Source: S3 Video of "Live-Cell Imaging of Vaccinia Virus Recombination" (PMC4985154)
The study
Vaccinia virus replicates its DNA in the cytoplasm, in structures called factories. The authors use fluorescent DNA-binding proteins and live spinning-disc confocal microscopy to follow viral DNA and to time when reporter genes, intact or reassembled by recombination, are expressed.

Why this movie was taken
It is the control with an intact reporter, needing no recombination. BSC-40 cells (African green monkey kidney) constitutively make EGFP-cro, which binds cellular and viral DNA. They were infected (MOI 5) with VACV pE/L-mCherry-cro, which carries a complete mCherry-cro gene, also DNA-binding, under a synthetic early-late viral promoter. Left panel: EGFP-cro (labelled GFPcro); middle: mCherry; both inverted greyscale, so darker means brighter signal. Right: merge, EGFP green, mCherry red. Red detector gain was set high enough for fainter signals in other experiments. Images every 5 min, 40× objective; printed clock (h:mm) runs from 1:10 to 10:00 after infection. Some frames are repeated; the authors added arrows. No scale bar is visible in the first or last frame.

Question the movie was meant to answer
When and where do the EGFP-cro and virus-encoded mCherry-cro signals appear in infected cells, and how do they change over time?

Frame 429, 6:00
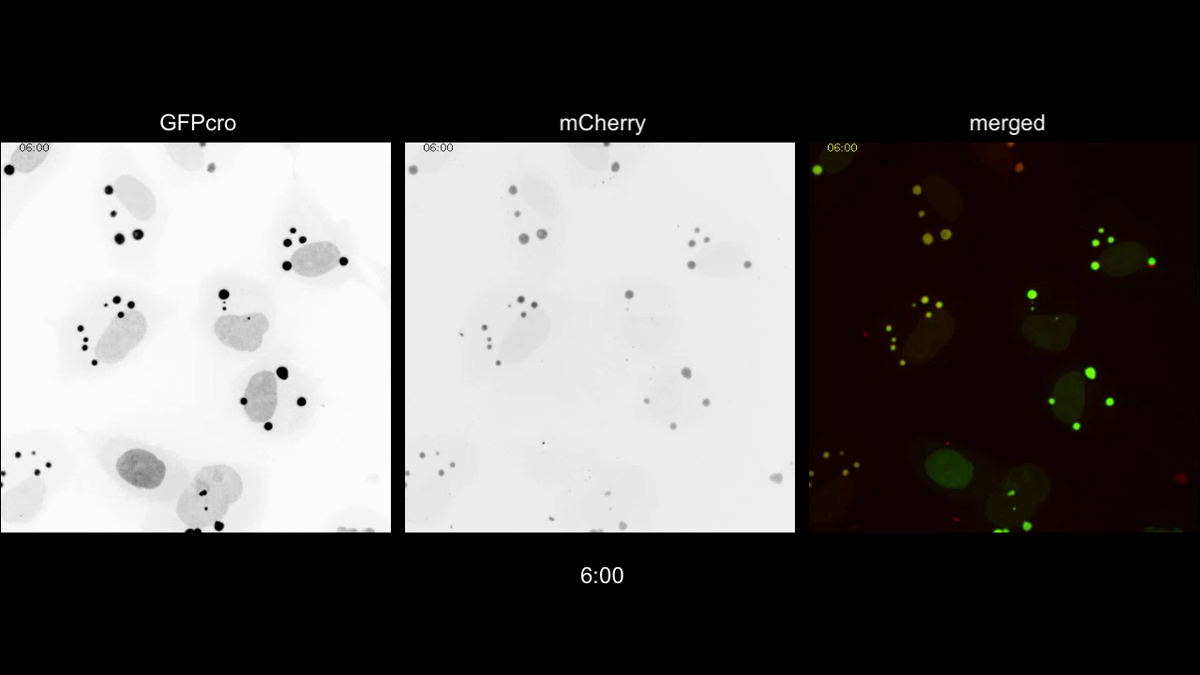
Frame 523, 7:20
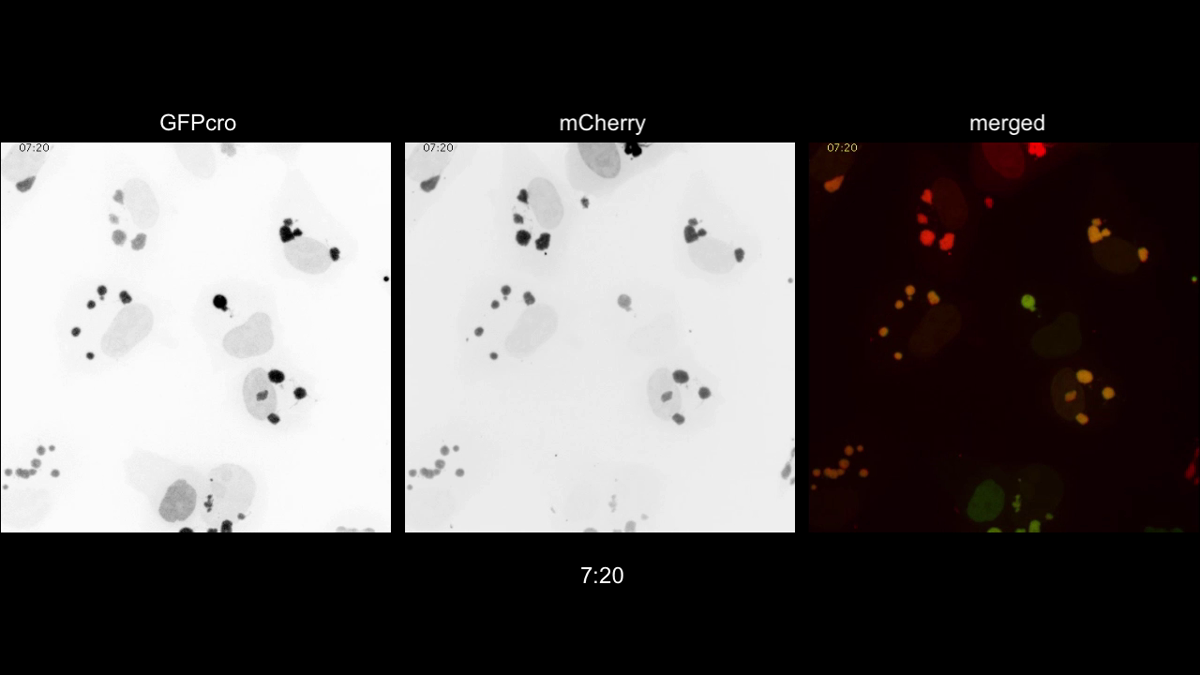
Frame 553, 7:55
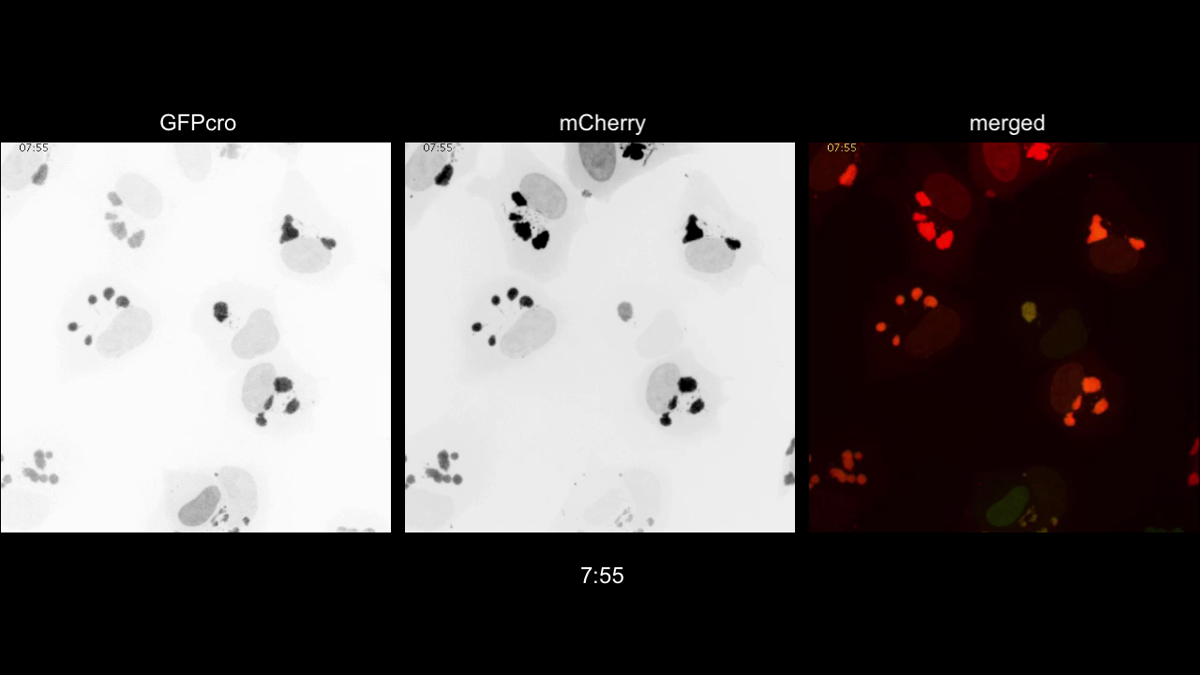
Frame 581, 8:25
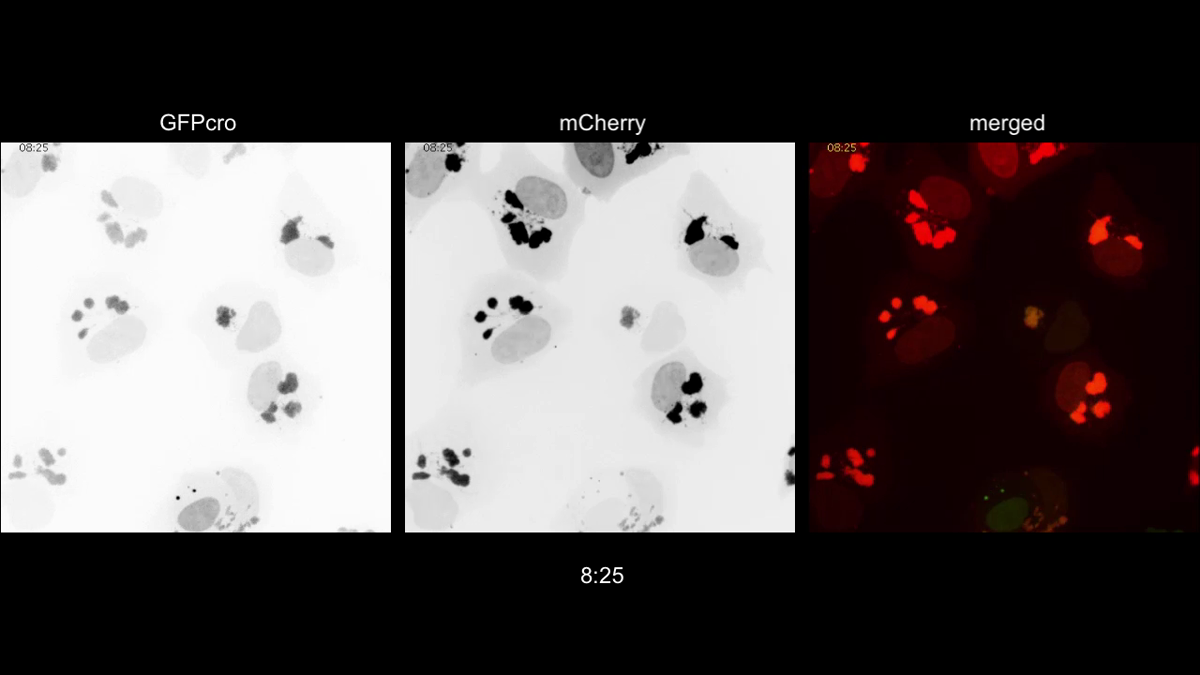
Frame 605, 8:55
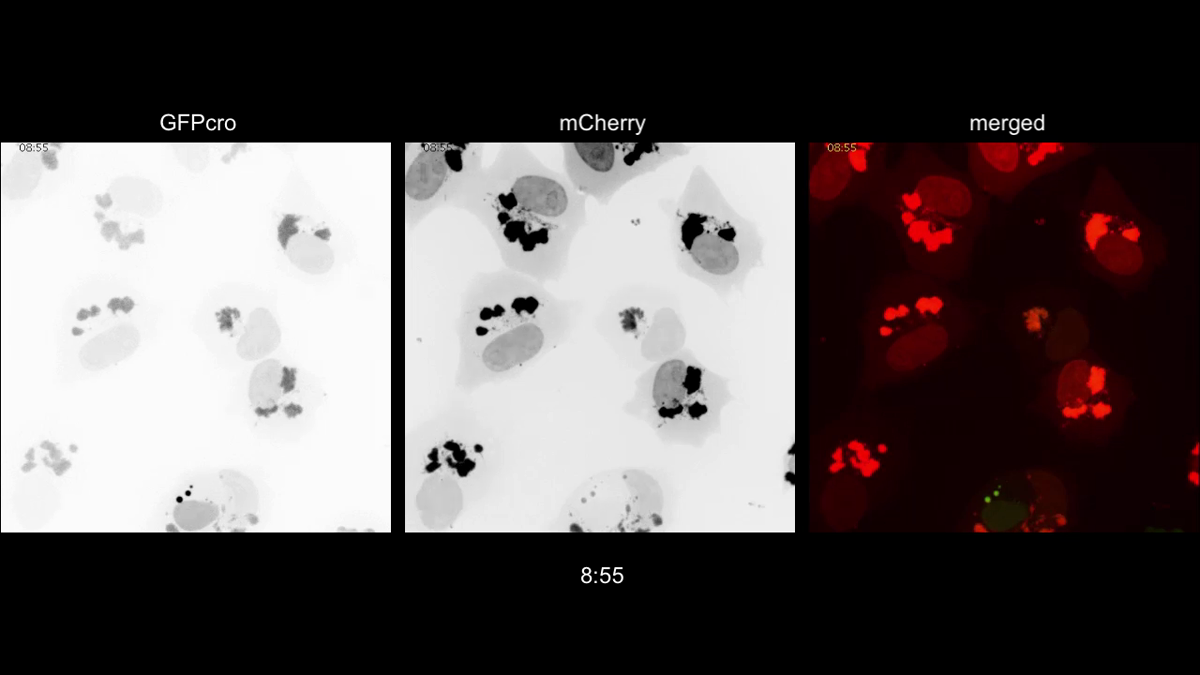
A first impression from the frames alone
One cell shows nuclear viral reporter for more than two and a half hours before any visible viral DNA focus. Frames: a faint mCherry-cro haze rises in this nucleus from about 5:20, but EGFP-cro foci become barely detectable only at about 8:00. In the upper-edge cell the same gap is about ten minutes. Inference: early expression and the start of visible replication can be uncoupled in single cells, perhaps through low genome number, slow uncoating or a host restriction that later gives way. The cell overlaps the strongly infected large lower cell, so out-of-plane signal, protein transfer or a second infection that founded the foci remain possible.

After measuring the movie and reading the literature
One infected cell lags before viral DNA appears
In 1 of 7 tracked cells a virus-made red protein gathered in the nucleus about two and a half hours before any viral DNA spot could be seen, against at most about 80 minutes in the other six; wide cell-to-cell delays of this kind are already known for vaccinia.

First, what is missing: no z-stacks, genome counts or marked viruses exist for this movie, and no other movie opened repeats the long gap (0 of 4, only S7 partly comparable, one cell, short gap). The cause is untested.

What is seen is real. Vaccinia transcribes early genes from the incoming core before its DNA is exposed. Red nuclear signal here reports virus-made protein; cytoplasmic EGFP-cro spots report exposed viral DNA. In 1 of 7 tracked cells red nuclear signal rose from 5:00-5:20 and was clearly above control noise from 5:30. Its visible cytoplasm showed no EGFP focus until 7:45-7:55. The gap is about two and a half hours, against at most about 80 minutes in the other six.

Bleed-through is excluded as far as this movie allows: this nucleus was bright green for hours without red, and 107 and 255 nuclear measurements in two control movies stay within noise. Cytoplasmic fusion is unlikely because EGFP levels stayed threefold apart.

Two points change the first reader's framing. Haze preceded foci in 5 of the 6 other cells (the sixth is ambiguous), so early expression ahead of visible DNA is usual here and only the length stands out. And this cell began more than two hours late, so it was a slow infection in two respects. Its foci then grew normally, which places the delay before visible foci. Low particle number is not supported by input puncta.

Evidence against: the haze is faint; foci over the bright nucleus could be masked at first; bright foci at the bottom edge at 6:50-7:20 were assigned to the neighbour only by position and continuity; and red particles appear beside the cell at 5:20. A second infection therefore remains open, though new progeny are unlikely that early because this virus shows no net new titre at 6 h. That figure also shows the reporter virus grows poorly, so the delay may be its own.

The source reports the opposite order, red about 35 minutes after factories. Its Fig 4A timing allows red before some factories, and Fig 2A includes this cell without comment. The nearest opened paper, PMC11347022, already measured wide, dose-dependent early-to-late delays in single cells. What remains new is one cell in which a DNA label puts the delay before visible foci.

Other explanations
1. EGFP bleed-through, under 3%. R was bright green (74-102) from 2:00 to 5:00 with no red. S1 and S2 nuclei stay within noise.

2. Out-of-plane light from L, about 5% for the onset; it may add to the signal after about 6:30. For: L's cytoplasm adjoins R. Against: far-side nuclear contrast before overlap, and L had haze from 3:00 without any in R.

3. Fusion with or protein transfer from L, about 5%. Nuclear EGFP stays threefold apart (74 against 23), against cytoplasmic mixing; transfer of mCherry alone is untested.

4. A second infection founded the foci, about 20%. For: two bright EGFP-negative mCherry particles (83, 92) beside R at 5:20 that persist; 5:20 to 7:55 is a plausible time to a focus. Against: similar particles lie elsewhere, they do not coincide with the new foci, and this virus shows no net new titre at 6 h (S1 Fig), so progeny are unlikely that early. They are too late to explain haze starting at 5:00-5:20 but could coincide with a 5:30 onset.

5. Foci too faint, hidden over the nucleus, below the frame or out of plane, about 30% as a contributor. For: nuclear EGFP texture of 15-29 could mask new foci, the bottom edge cuts the view late, there is no z-series. Against: R's visible cytoplasm is flat to 7:40, and other foci grew past 50 within about 20-30 min, which would not stay hidden for hours.

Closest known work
PMC11347022 (opened), the nearest. Same: single vaccinia infections with a pE/L mCherry reporter show widely varying early-to-late delay (means 6.0-7.2 h in two classes at MOI 1), shorter at higher MOI, with about half of infected cells stalled early at MOI 1; genome replication is suggested as the bottleneck. Different: HeLa cells, and the end point is late reporter, not visible viral DNA, which they call hard to assay live. Left as new: one cell in which a DNA label places a delay before visible foci.

PMC4985154 (source, opened): same movie; reports red after factories.

PMC6964908 (opened, passages only): same laboratory's EGFP-cro cells; the passages seen do not address haze before factories.

PMC12453400 (abstract opening only): early genes expressed from cores before uncoating.

PMC3709573 (abstract only): infected cells repel superinfecting virions, relevant to rival 4.

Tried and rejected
Checks cropped off the bottom of the panel and were superseded by a check. Seeds for L and T were wrong at first and reset in a check. Automatic focus hits for R at 6:50-7:20 and many after 8:15 mix in L's factories, so a cytoplasm-only measure was made. R and L masks are unreliable after about 8:05. The first control measure used a wide ring and drifted by -5 to +5, as large as R's early rise; it was replaced by the same local ring as in the main movie, which is quiet; part of a check failed and was rerun there. A cruder segmentation of the main movie without puncta removal is noisy at 2:00-2:20 (up to 3.2). The reader's 'about ten minutes' for the upper-edge cell was not measured; tracked upper cell U gives 30-40 min.

